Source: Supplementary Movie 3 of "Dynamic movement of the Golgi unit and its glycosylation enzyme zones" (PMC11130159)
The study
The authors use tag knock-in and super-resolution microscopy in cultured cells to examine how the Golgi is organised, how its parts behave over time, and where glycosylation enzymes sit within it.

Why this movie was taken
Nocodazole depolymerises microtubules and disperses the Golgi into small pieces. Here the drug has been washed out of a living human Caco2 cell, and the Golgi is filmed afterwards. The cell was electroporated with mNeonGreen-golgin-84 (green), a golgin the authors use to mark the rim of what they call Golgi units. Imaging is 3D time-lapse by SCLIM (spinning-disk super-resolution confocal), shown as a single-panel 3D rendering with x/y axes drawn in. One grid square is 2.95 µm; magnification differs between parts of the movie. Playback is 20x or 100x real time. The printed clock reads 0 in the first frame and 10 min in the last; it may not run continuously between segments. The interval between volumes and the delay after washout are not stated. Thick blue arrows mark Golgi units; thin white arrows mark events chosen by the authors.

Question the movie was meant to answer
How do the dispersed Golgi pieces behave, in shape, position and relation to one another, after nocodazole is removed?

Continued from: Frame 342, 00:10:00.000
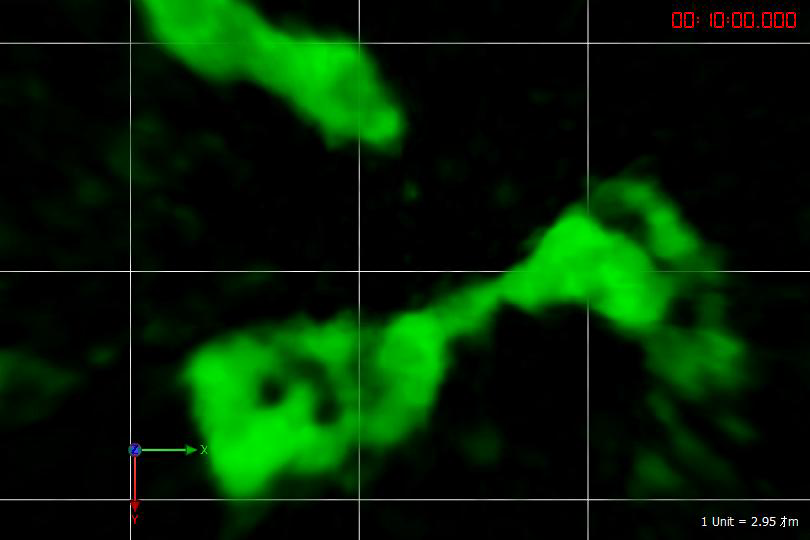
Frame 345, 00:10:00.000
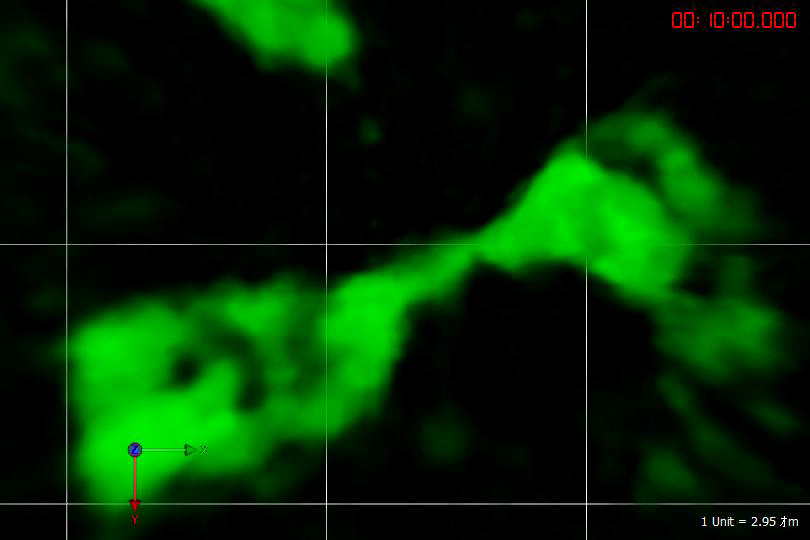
The Golgi units have not changed: the clock still holds at 10:00 while the same face-on view is only enlarged, so the broadening of the ring is magnification and the detached cluster merely moves toward the edge of the view.

The larger scale shows the shape of the link better, but it is not a second angle and cannot test the link independently. The bridge stays continuous face-on, tapering from the ring's lobe to a neck roughly 0.3 µm wide where it meets the cup-shaped unit. That shape would suit membrane drawn mainly from the ring, as the earlier stretching of its arm suggested. A neck this close to the resolution limit still cannot show whether the membranes are fused or tightly tethered.

In the ring, both small holes and the tongue of golgin-84 between them are clearer, but chance overlap in depth cannot be excluded from this one viewpoint. Signal crosses the dimmer zone beside the bridge-bearing lobe, leaving both a single folded rim and several closely packed units possible.

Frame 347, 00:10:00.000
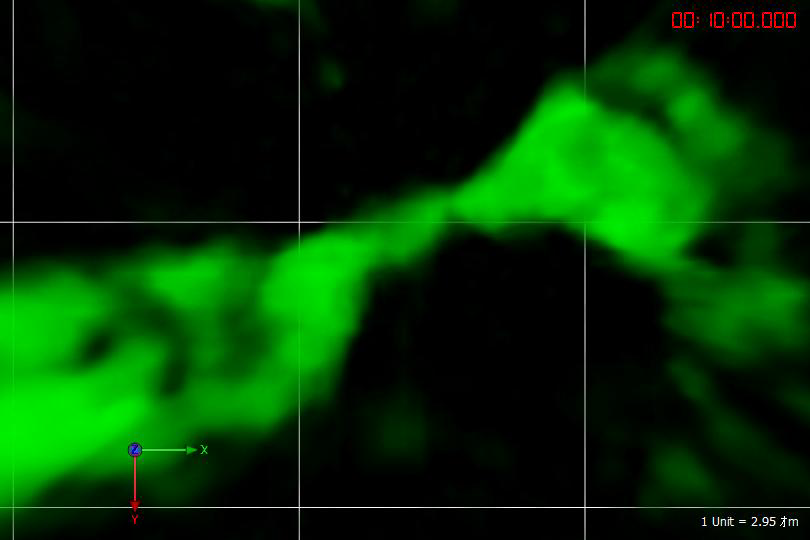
The Golgi units have not changed: the clock still holds at 10:00 and the face-on view is only enlarged further, so no structure has moved or stretched.

The magnification gives the cup-shaped unit some internal structure. Its body, which looked almost evenly filled, now shows a slightly dimmer patch bordered by a brighter curved edge on the side away from the bridge. That would suit a golgin-84 rim seen obliquely around membrane with less tether, although the contrast is weak. A fine strand also runs from its lower corner to the dimmer far-side body, so that body is probably attached to the unit.

In the ring, the dim zone beside the bridge-bearing lobe is closed below by a band of moderate signal, like a third, partly filled loop. This leans slightly toward several linked rims over one folded rim. The bridge still looks continuous, with its neck near 0.3–0.4 µm, so fusion versus tight tethering stays unresolved.

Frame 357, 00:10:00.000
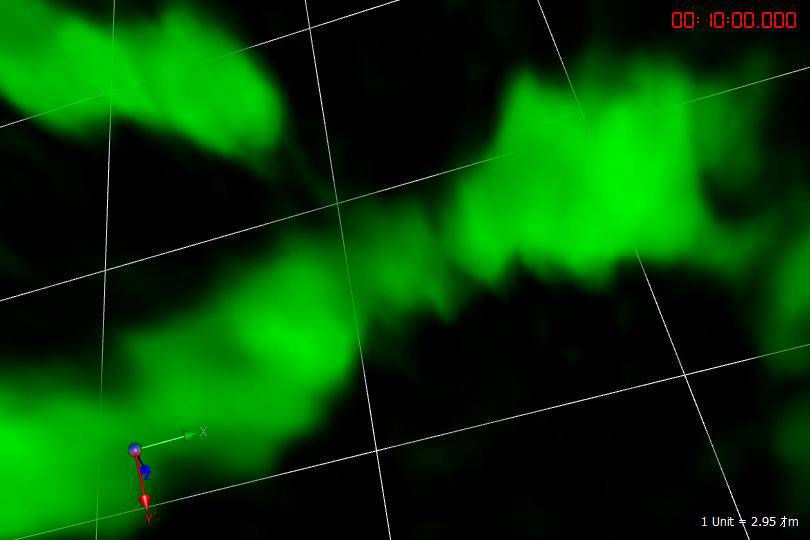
The Golgi units have not changed: the clock still holds at 10:00, and the view now tilts, which alone brings the detached cluster nearer and hides the ring's holes.

This first oblique view of the link weakens my earlier reading of a continuous bridge. Where the bridge meets the cup-shaped unit, a dim seam now runs through much of its depth; even at the brightest crossing, golgin-84 signal drops by about a third below the bridge's own. Blur along the imaging depth would stretch both membranes but would not be expected to create a seam between them. The two may therefore be tethered edge to edge, or joined by a narrow, golgin-84-poor tubule. The bridge also looks almost 1 µm deep, suggesting a flattened sheet rather than a round tubule, though blur exaggerates this depth.

The faint speck noted earlier becomes a dim streak from the detached cluster's tapered tip toward the bridge. It may be a thin remnant of the broken neck, but it is too weak to show a surviving connection.

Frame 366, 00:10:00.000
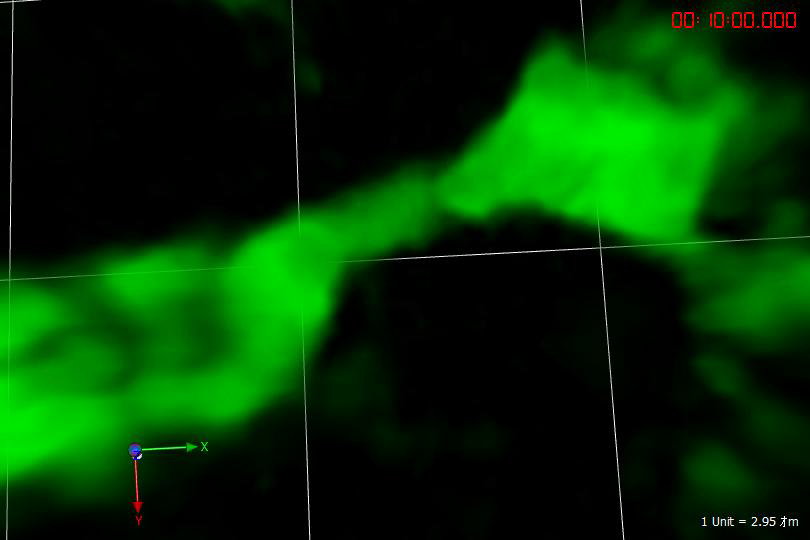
The Golgi units have not changed: the clock still holds at 10:00 and the view only swings back toward face-on, which reopens the ring's holes and carries the detached cluster out of view.

The return does test the link. The bridge, roughly 1.2 µm long, runs smoothly from the ring's lobe, but a faint seam of about 0.1 µm remains where it meets the cup-shaped unit. Dim golgin-84 signal crosses it, so the seam is not unique to the steep tilt, and tight tethering or a golgin-poor tubule stays as plausible as fused rims. The unit itself tapers to a blunt point at this seam, so membrane has probably been drawn from both partners, not mainly from the ring as I suggested.

The dim streak from the detached cluster shrinks to a small speck, isolated from the bridge by about 1 µm. Depth blur had probably stretched it, so a surviving thread of the broken neck is now less likely.

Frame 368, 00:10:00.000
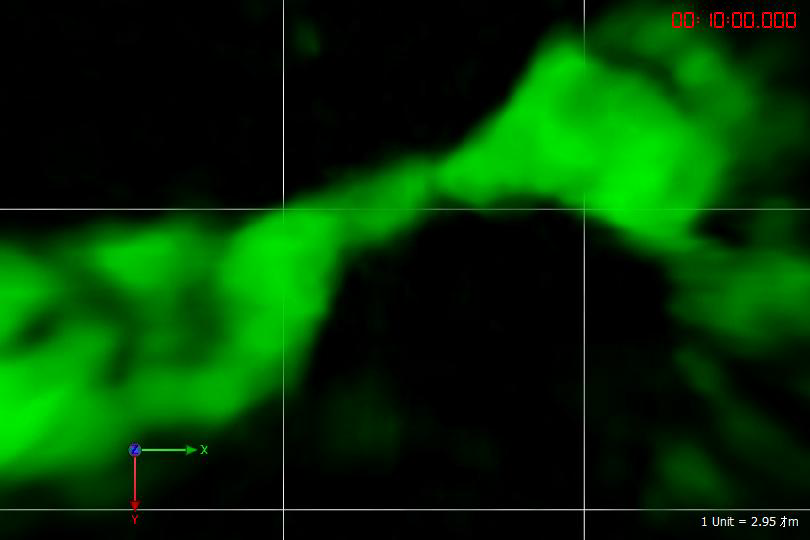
The Golgi units have not changed: the clock still holds at 10:00 and the view only settles face-on, so the ring's reopening slits are perspective. This angle keeps depth blur out of the image plane, making it the best test of the link.

The bridge, about 1 µm long, meets the cup-shaped unit at a pinch roughly 0.3–0.4 µm wide. The seam there shrinks to a faint line too thin to size, and golgin-84 signal across it is no lower than midway along the bridge, so the deeper seam seen earlier may partly reflect the tilt. This moves me slightly back toward a continuous narrow neck, though a line this thin cannot separate fused from tightly tethered membranes.

A dark groove now separates the cup-shaped unit's main body from its dim far-side arc, supporting a looped rim or a closely apposed second unit. In the ring, the tongue is outlined by a dim curved band but stays broadly attached to the thick lobe, which suits an infolded rim as well as several linked rims.

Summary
Golgi stacks are normally joined into a ribbon with the help of microtubules. Nocodazole leaves separate units, whose rims golgin-84 marks here [PMC6294550]. In the overview (0:00–19:50, one volume every 10 s), dozens of mostly 0.5–1.5 µm bodies and a few chains did not simply gather into a ribbon. A chain present at 0:00 thinned from 1:40, hung by strands from 3:10 and had lost its upper body by 4:50. At 11:40 several units joined into one mass within 10 s and then released a smaller unit. The mass drew out into an 8 µm chain by 14:00, whose tip came and went; it gained a large unit by 17:20 and lost its upper stretch by 17:30.

The replay (5:50–10:00) showed how contacts arise. A cup-shaped unit's arms changed repeatedly until one met a neighbouring cluster at 6:50–7:00. A faint strand linked the same unit to a ring-shaped unit by 7:40 and strengthened by 8:30. The cluster's junction thinned and recovered at 8:20–8:40 and again at 9:30–9:40, then broke between 9:50 and 10:00, while the bridge to the ring persisted. Motors on regrown microtubules probably pull these membranes, with tethers holding some contacts; none of these was imaged.

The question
The movie answers partly. Golgi units change shape within tens of seconds, opening into cups and rings and extending arms (0:10, 3:30, 5:50–7:00). They shift by micrometres, and opposite movements at 9:50–10:00 show that drift is not the whole cause. They connect, part and reconnect (7:00, 7:40, 10:00, 11:40, 15:20, 17:20), yet often stay distinguishable, as the two marked units do at 10:00. The net trend toward longer chains is modest, and no complete ribbon forms. Fusion is not proven: a seam in the 10:00 bridge, shallow face-on and deeper when tilted, leaves tight tethering possible. In the paper's other movies without nocodazole, golgin-84-labelled units also attach and detach over minutes, and the authors mark a partition between fusing units, so such exchange is not unique to recovery. One cell, an unknown delay after washout and no drug-maintained comparison prevent attributing the behaviour to microtubule regrowth.

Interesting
1. One unit lost its link to the cluster by 10:00 but kept its bridge to the ring. Pulling force or tethering may be set separately at each junction. I am confident of the separate fates, not the cause. Image microtubules alongside golgin-84, inhibit dynein, and cut individual bridges with a laser to test for recoil.

2. At 7:10 a stub, a bead and a process lined up between the cup-shaped unit and the ring, and the gap switched sides at 7:20 and 7:30 before a continuous strand appeared at 7:40. A link may be assembled from pieces passed between units, or a fine, golgin-poor tubule may already span the gap. Moderate confidence in the alignment, low in the mechanism. Add a general Golgi membrane marker with faster imaging, or use correlative electron microscopy.

3. The ring showed one core at 7:00 but two small holes around a tongue at 10:00. The rim may fold inward, or several units may pack together. Low to moderate confidence. Track a photoconverted unit, and bleach an enzyme marker on one side of a bridge to test whether membrane and enzymes exchange.

